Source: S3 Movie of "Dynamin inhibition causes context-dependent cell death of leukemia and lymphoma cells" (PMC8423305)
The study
The authors treat human leukemia cell lines, patient bone marrow cells and a mouse lymphoma model with drugs that inhibit dynamin, a GTPase involved in endocytosis and cell division, and measure survival, proliferation and markers of cell death.

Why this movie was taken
It is the untreated control for a matching movie in which the dynamin inhibitor MitMAB (5 µM) is added. The caption lists no drug here. The cells are THP-1, a human monocytic leukemia line that grows in suspension, in a chamber slide at 37°C and 5% CO2. Single panel: differential interference contrast (grey) merged with two fluorescence channels. CellEvent caspase-3/7 probe reports active caspase-3/7 (taken to be green); DRAQ7 stains nuclei of cells with a permeabilised plasma membrane (taken to be red). The paper does not state the colours; yellow may be overlap of the two. 10X objective, one image every 10 min, printed clock 00:00 to 23:50 (h:min). Scale bar 50 µm.

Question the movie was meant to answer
Without drug, do THP-1 cells become positive for either marker over about 24 h, how many, and when?

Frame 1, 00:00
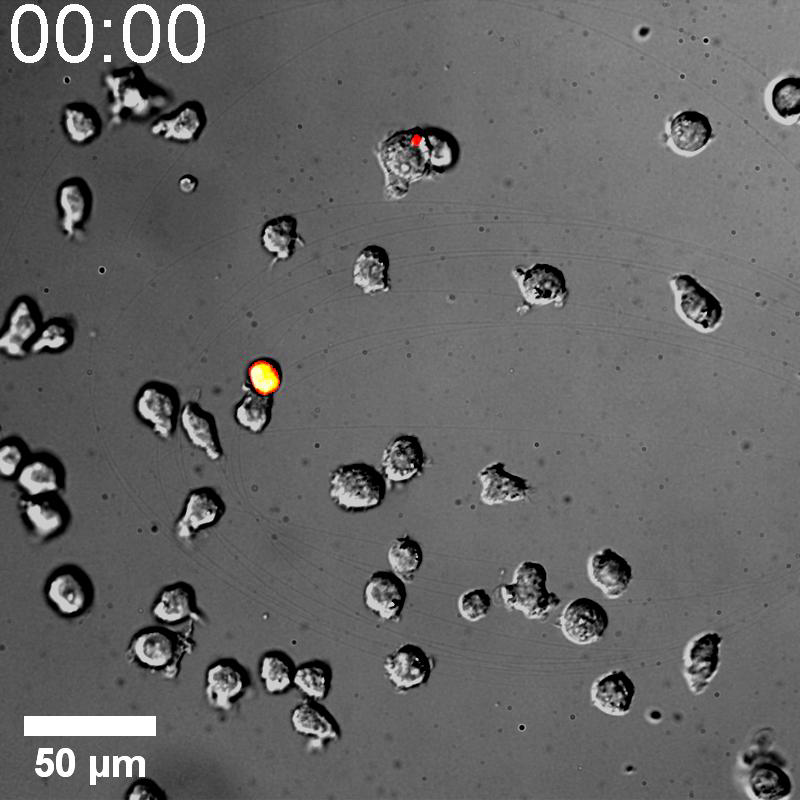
THP-1 cells are leukemic monocyte precursors that divide in suspension while keeping some monocyte behaviour, such as crawling and engulfing debris. Their survival depends on keeping executioner caspases-3 and -7 as inactive zymogens and the plasma membrane sealed. The two probes test these separately: active caspase cleaves CellEvent, freeing a dye that binds DNA and fluoresces, while DRAQ7 reaches DNA only through a leaky membrane. Apoptosis in culture usually gives caspase signal first and DRAQ7 later; DRAQ7 alone would suggest lysis without caspase activation. With no dynamin inhibitor, this culture sets the background death rate.

At the start the population is overwhelmingly viable: of roughly forty cells, nearly all exclude DRAQ7 and lack caspase signal. Many are polarised, with ruffled edges or tapering tails that suggest active actomyosin and probably migration, though one frame cannot show movement; others are round. One small, round cell touching an unlabelled neighbour appears positive for both markers, so it probably finished apoptosis and lost membrane integrity before imaging began. It belongs to the starting background, not to deaths during the movie. A DRAQ7 speck on a cell cluster is far smaller than a nucleus, so it is probably a dead-cell fragment, attached or engulfed, while its host still looks intact.

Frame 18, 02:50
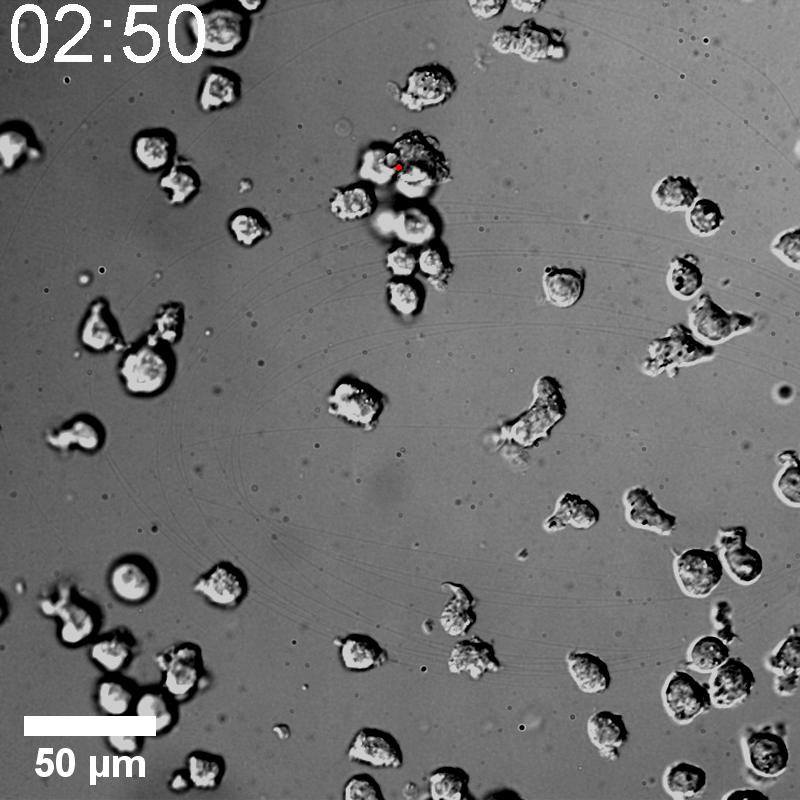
The culture stays alive and highly motile, with one possible new caspase activation. At 02:10 a small, round, vacuolated cell at the field margin, about 12 µm across, carries a weak caspase-3/7 patch without DRAQ7. A similar cell is unlabelled at 02:00, and by 02:20 it is half out of view, so its onset and fate cannot be confirmed. The other cells reshuffle extensively, repeatedly extending and retracting tails and ruffles, which fits actomyosin-driven amoeboid crawling, although fluid drift probably adds to the displacement. Groups form and loosen within tens of minutes, and a chain of cells now adjoins the cell carrying the DRAQ7 speck. This suggests weak, reversible adhesion; in monocytic cells, integrins such as LFA-1 binding ICAM-1 can do this.

The double-positive corpse travels across the field, about 25–50 µm every 10 minutes, and crosses the margin at 01:00. A dead cell cannot crawl, so living cells beside it probably dragged it, or fluid carried it; its loss is not recovery. A caspase-positive particle about 6 µm across, far smaller than a cell, drifts through from 00:30 to 01:10 and has nearly lost its signal by 01:20; it is probably an apoptotic body. The speck's host keeps ruffling and its own nucleus excludes DRAQ7, supporting attached or engulfed debris.

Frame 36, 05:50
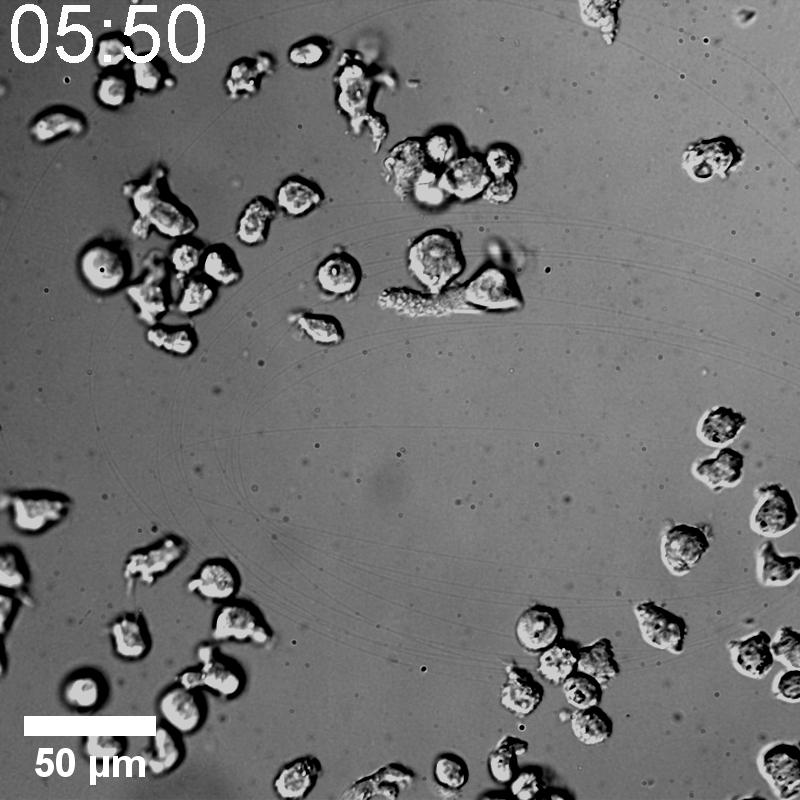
The culture holds its low death rate: no intact cell is seen switching on caspase-3/7 or admitting DRAQ7. Two DRAQ7-positive bodies pass through already labelled. A small one comes in across the margin at 04:00, moves among crawling cells and leaves by 05:00; a larger one shows at the field corner from 04:20 and slips out after 05:20. They are therefore probably corpses or debris carried in and out, and their time of death is unknown.

The DRAQ7 speck fades gradually, weakening from about 01:40 to its last trace at 03:30, while its host cluster stays unlabelled and keeps ruffling. Such a slow loss fits phagolysosomal digestion of engulfed DNA better than sudden shedding, although dye fading or a slow change of focus could look alike.

That cluster rearranges yet persists throughout, so some contacts last hours, longer than the earlier note implied. From 04:50, a few cells stretch into long, branched or trailing shapes, about 50 µm by 05:20, suggesting strong protrusion with slow rear release; closely joined cells may contribute. Such remodelling requires a living, energised cytoskeleton.

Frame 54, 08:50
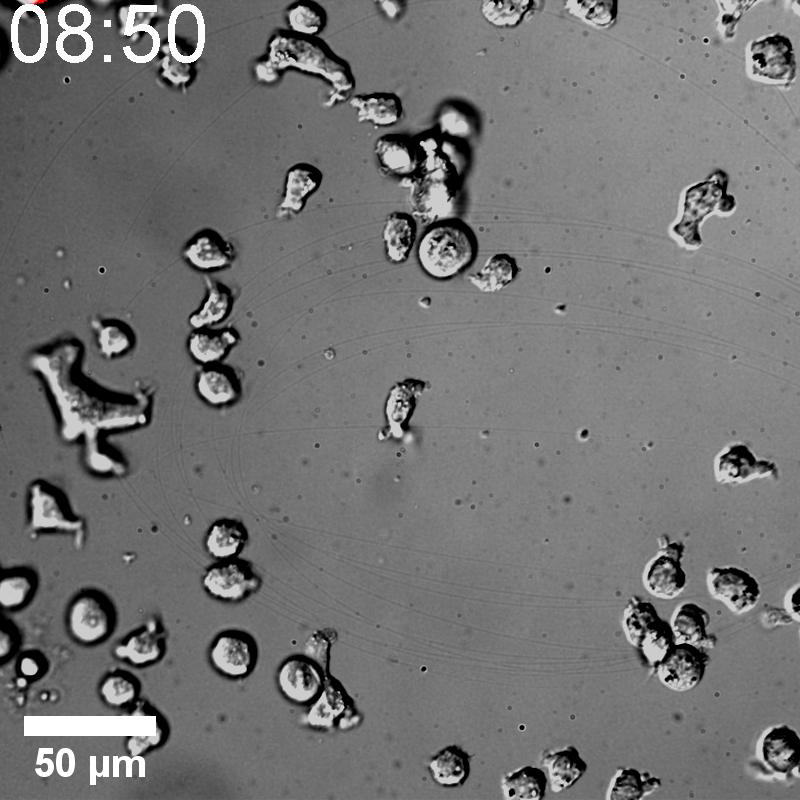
Two corpses cross the field already labelled, while one cell may be dying without either marker. A round, leaky cell enters at 06:10, passes the left cluster at 06:20 and leaves by 07:20 after travelling about 150 µm. Its DRAQ7 signal is strong and its caspase signal confined to a small, intermittent spot, which could mean late apoptosis with fading probe or lysis with little caspase activity; it was probably floating.

A smaller, compact, double-positive corpse enters at 07:10 and moves with the living cells it touches, some 100 µm between 07:20 and 07:50, until it nears the margin at 08:00. These unlabelled neighbours are probably carrying it. A DRAQ7-positive edge enters the field at 08:50.

Near the left margin, a cell sheds a spray of small vesicles from about 07:40 and condenses into a dense, nearly stationary body by 08:20. This looks like a dying cell breaking up, yet neither probe reports it, so marker counts may miss some deaths or their first hours.

Living cells keep crawling, and one branched body, perhaps several joined cells, spans about 50 µm. A large cell on the persistent cluster, irregular earlier, becomes smoothly round from about 08:10, and another near the left margin stays round from 07:40; rounding may precede mitosis, but neither has divided yet.

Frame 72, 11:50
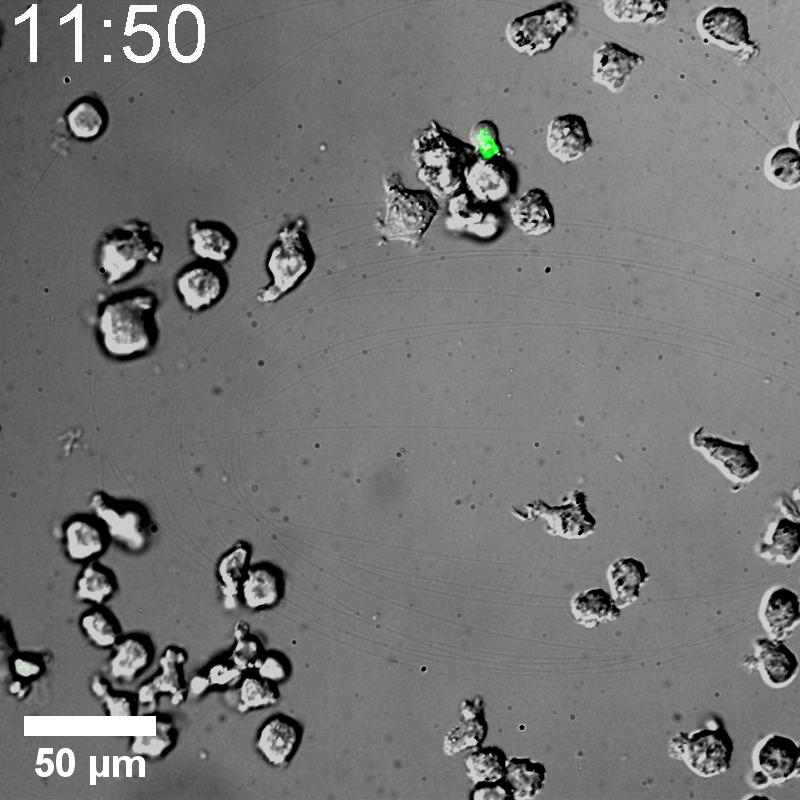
The untreated culture now shows both cell division and its first convincing candidate for apoptosis. The smooth round cell near the left margin, unlabelled and about 20 µm across, elongates at 09:00 and is cleaved into two equal bodies by 09:10; by 09:30 these spread and crawl as separate cells. This is mitotic rounding followed by two-way cytokinesis, so the division machinery works without drug.

In the persistent cluster, caspase-3/7 signal is absent at 09:50 and marks a small, round cell at the cluster's edge by 10:00, brightening over the next hour. DRAQ7 stays out for nearly two hours, so its membrane probably remains sealed, fitting early apoptosis; its small size fits apoptotic shrinkage. As the cluster reshuffles constantly, an already positive cell could instead have arrived. Neighbours stay unlabelled, so death is not visibly spreading.

The dense, vesicle-shedding body at the left margin becomes faintly caspase-positive from 11:30 to 11:50, far weaker than the cluster cell, some three hours after it condensed. If real, caspase activity there is low or late, or the body lies out of focus.

The rest of the population keeps crawling and regrouping. A large body like the branched one crosses mid-field at 09:10–09:30 still about 50 µm long and continuous in outline, which suits one giant cell as well as several joined ones.

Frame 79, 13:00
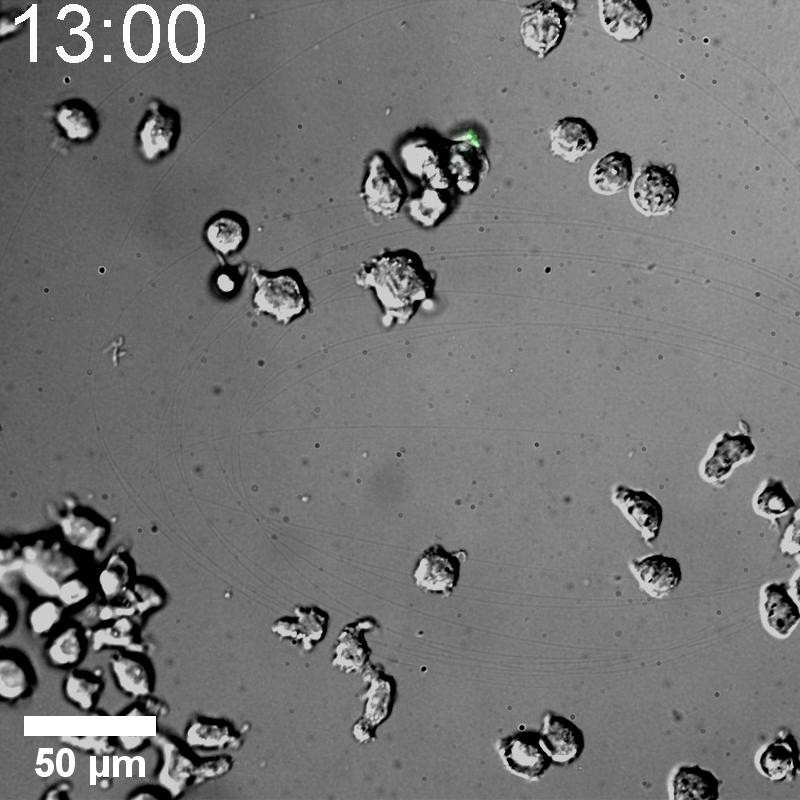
The apoptosis candidate in the persistent cluster now looks stronger. Caspase-3/7 signal stays bright in this small cell to 12:50, nearly three hours after it appeared, with no DRAQ7 entry, so its membrane is probably still sealed. It shifts around the cluster between frames, probably because crawling neighbours push or carry it. At 13:00 only a small, dim patch remains, on a blurred edge of the cluster. So abrupt a drop, within 10 minutes, suggests that the cell was lifted out of focus, although break-up or partial engulfment remains possible; caspase shutdown alone should not erase dye already bound to DNA.

The dense, knobbly body at the left margin keeps its faint caspase signal at 12:00, its fourth consecutive labelled frame, and loses it by 12:10; from 12:20 it can no longer be identified among crowding cells. With its earlier shedding of vesicles, this makes it a plausible second dying cell, though a weakly labelled one.

Elsewhere, loosely chained cells stretch out at 12:10–12:20 and then pack into a larger aggregate, joined by a large body at the margin. A large cell near the persistent cluster bears rounded knobs but no marker, so these probably reflect motile blebbing rather than death.

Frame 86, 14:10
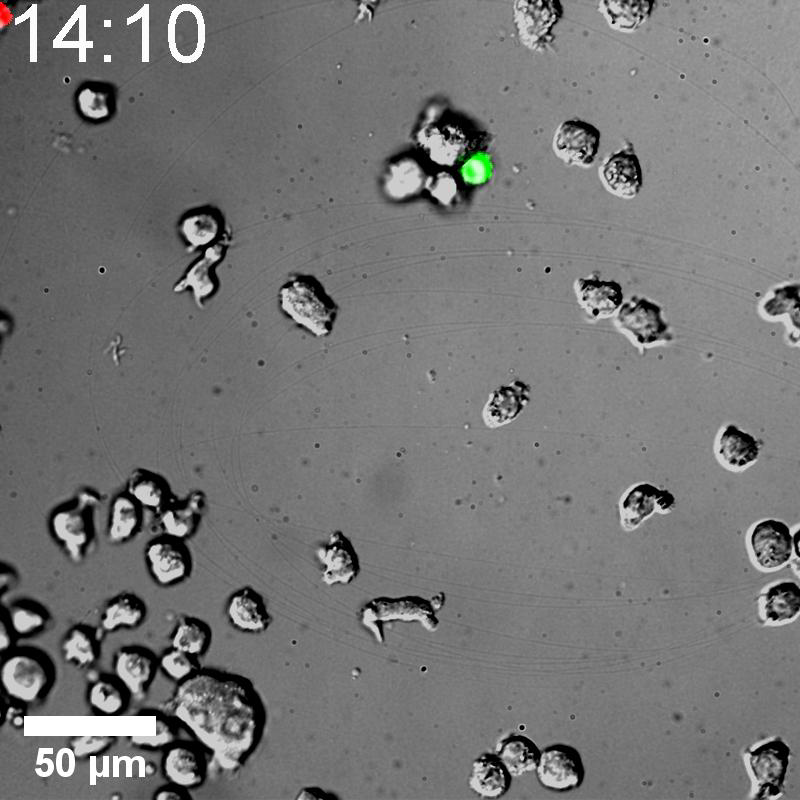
The caspase-positive cell in the persistent cluster has not broken up or been engulfed. Its signal is absent at 13:10 but back at 13:20 in a compact, round cell about 12 µm across. Another dip at 14:00, when the cell looks blurred, reverses by 14:10, so these losses probably reflect the mobile cluster lifting it out of focus; living neighbours are transparent and should not hide its fluorescence by themselves. If it is the same cell, caspase-3/7 signal has lasted just over four hours without visible DRAQ7 entry, fitting apoptosis with a still-sealed membrane. Its neighbours remain unlabelled.

A second caspase-positive object shows at the left margin by 13:50, cut off by the field edge, with two small vesicles beside it. It may be the dense, vesicle-shedding body seen nearby until 12:10, pushed to the edge.

The large aggregate disperses between 13:20 and 13:40, so its adhesion was reversible, and a giant cell emerges, 30–40 µm across. It excludes both markers and keeps changing shape, so it is probably alive. Failed cytokinesis or cell fusion could produce such a cell; its nuclei cannot be counted here.

A DRAQ7-positive body enters at the field corner at 14:10, its time of death unknown. Background death therefore remains low.

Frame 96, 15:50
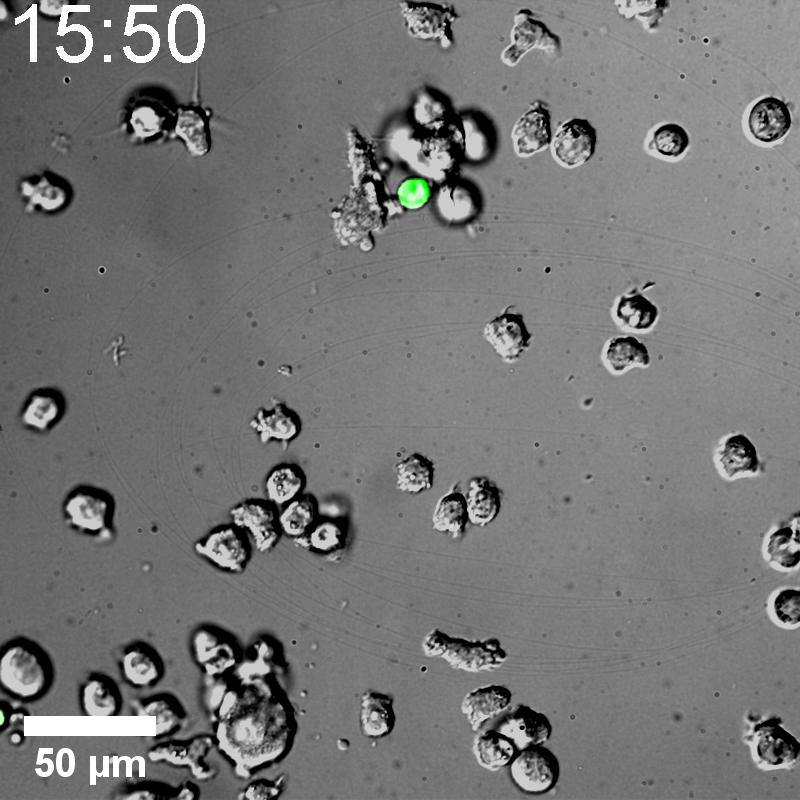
The apoptotic cell in the persistent cluster keeps its membrane sealed. It loses its signal at 15:20, when a blurred body lies at the cluster's edge, shows only partly at 15:30 and returns by 15:40 as a smooth sphere still about 12 µm across. The loss therefore probably reflects focus. If it is the same cell, it has been caspase-3/7-positive for nearly six hours without visible DRAQ7 entry. The steady size and repeated returns argue against fragmentation or digestion of the whole cell, so secondary necrosis has probably not begun. Living cells keep carrying it around the cluster, and newly attached, ruffled cells beside it stay unlabelled.

The caspase-positive object at the left margin stays almost still and is present at 14:40 and 15:50, without DRAQ7. The field edge cuts it off, so it could be a dying cell or a fragment. A caspase-positive speck at 15:20–15:40 is probably an apoptotic body.

The DRAQ7-positive corner body is gone by 14:30. The giant cell stays unlabelled and keeps changing shape, with smaller cells gathered against it, while nearby groups pack and loosen.

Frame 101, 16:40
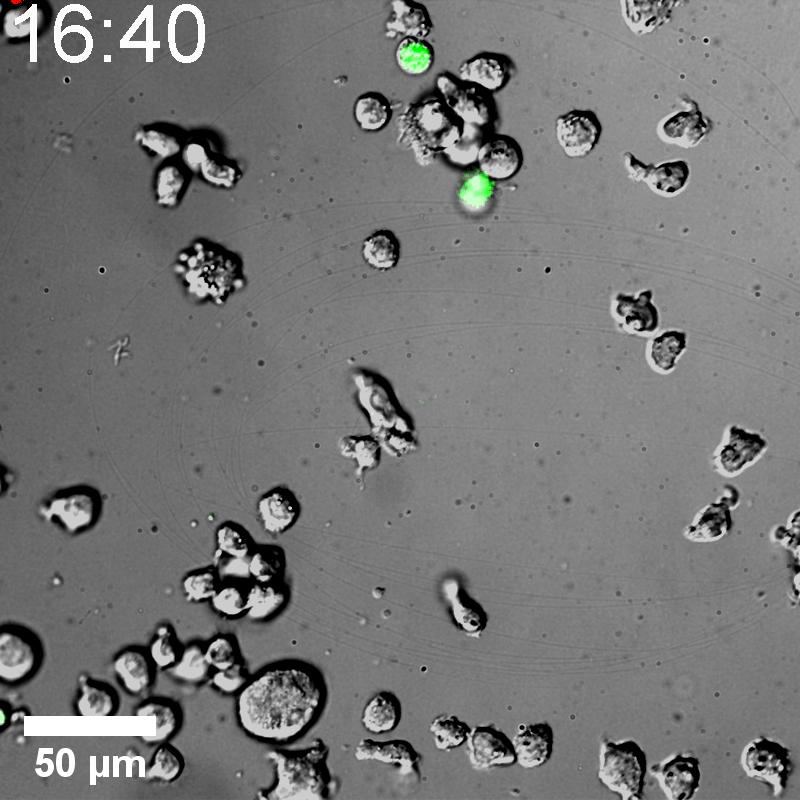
The background of apoptosis now includes a second intact caspase-3/7-positive cell, but it switched on before it could be seen. It enters already labelled at 16:10 and lies near the persistent cluster by 16:40 as a sphere about 13 µm across, without DRAQ7. Living cells touch it along the way, so they may be carrying it; its arrival does not show death spreading.

The first apoptotic cell, if the same, has been caspase-positive for over six hours and still excludes DRAQ7. A second, blurred patch beside it at 16:00 could be a fragment or movement during imaging. It later looks blurred, probably lifted out of focus, so its integrity is harder to judge.

A large unlabelled cell changes from irregular to densely knobbed between 16:10 and 16:40. This fits dynamic blebbing, though early apoptosis is possible. The giant cell rounds into a smooth oval as attached cells leave and regroup nearby. A DRAQ7 speck at the corner is too cut off to interpret.

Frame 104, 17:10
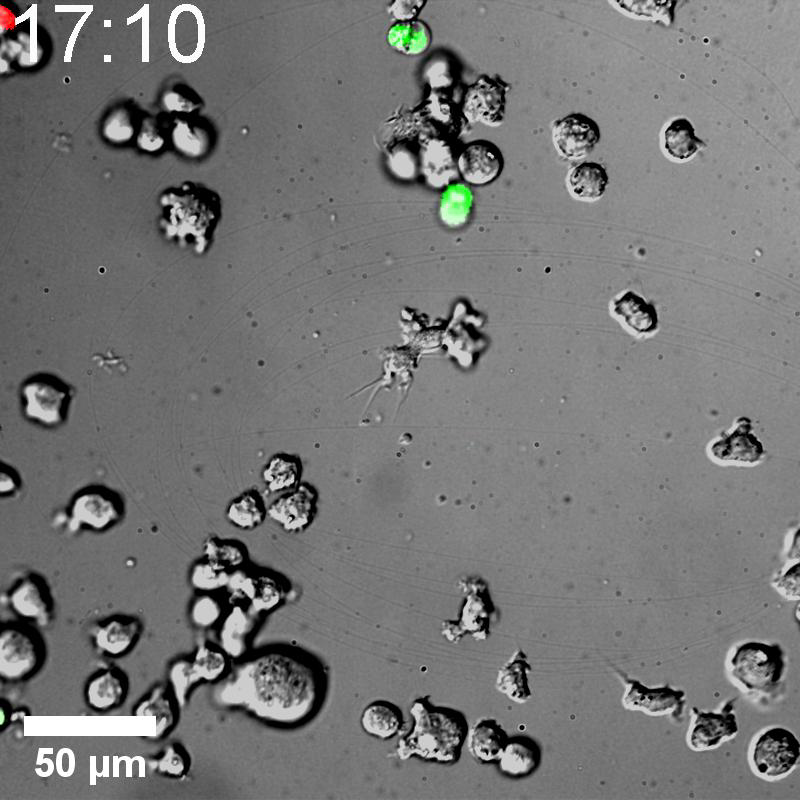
Both caspase-3/7-positive cells still keep DRAQ7 out, so they remain in apoptosis with probably sealed membranes, and no intact neighbour joins them. In the more recent arrival the signal looks patchy, but the patches follow the cell's own surface relief in the merged image, so they do not report condensed or fragmented chromatin. The first candidate, if the same cell, has passed seven hours of caspase signal and comes back into sharper focus, still compact and whole.

The densely knobbed cell loses most of its knobs by 16:50, then forms irregular lobes without gaining either marker. That reversal favours dynamic blebbing over early apoptosis.

The giant cell rounds up, then appears to push a broad, smooth lobe toward neighbouring cells by 17:10, probably living protrusion, though an overlapping cell could mimic it. Nearby groups merge by 16:50 and partly loosen, while stretched cells mid-field trail fine processes, probably retraction fibres or filopodia. More of the DRAQ7-positive corner body is visible, but its time of death remains unknown.

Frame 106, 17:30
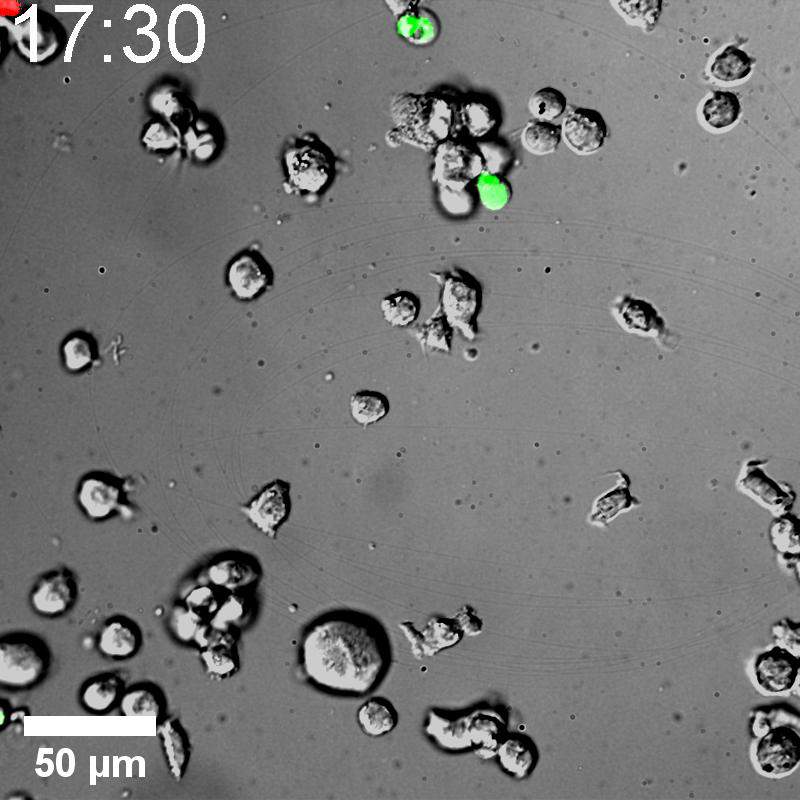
The two caspase-3/7-positive cells remain in apoptosis without detectable DRAQ7 entry, while the living cells keep crawling and no intact cell switches on either marker. The first, if the same cell, reaches seven and a half hours and shifts with its cluster; a tapered end now presses against neighbours, perhaps squeezed or pulled by them. The other keeps a rounded outline, so there is no sign yet that it has broken into apoptotic bodies.

The giant cell loses its broad lobe by 17:20, then separates from the aggregate and lies about 30 µm away, smooth and rounded, by 17:30. This fits retraction and detachment of a living cell, although the lobe could have been an overlapping neighbour that left.

The formerly knobbed cell, if followed correctly, travels roughly 50 µm in 20 minutes, further favouring motile blebbing over apoptosis. Mid-field, fine processes persist at 17:20 but are mostly gone by 17:30 as the cells regroup, showing that they were transient. The neighbouring aggregate tightens.

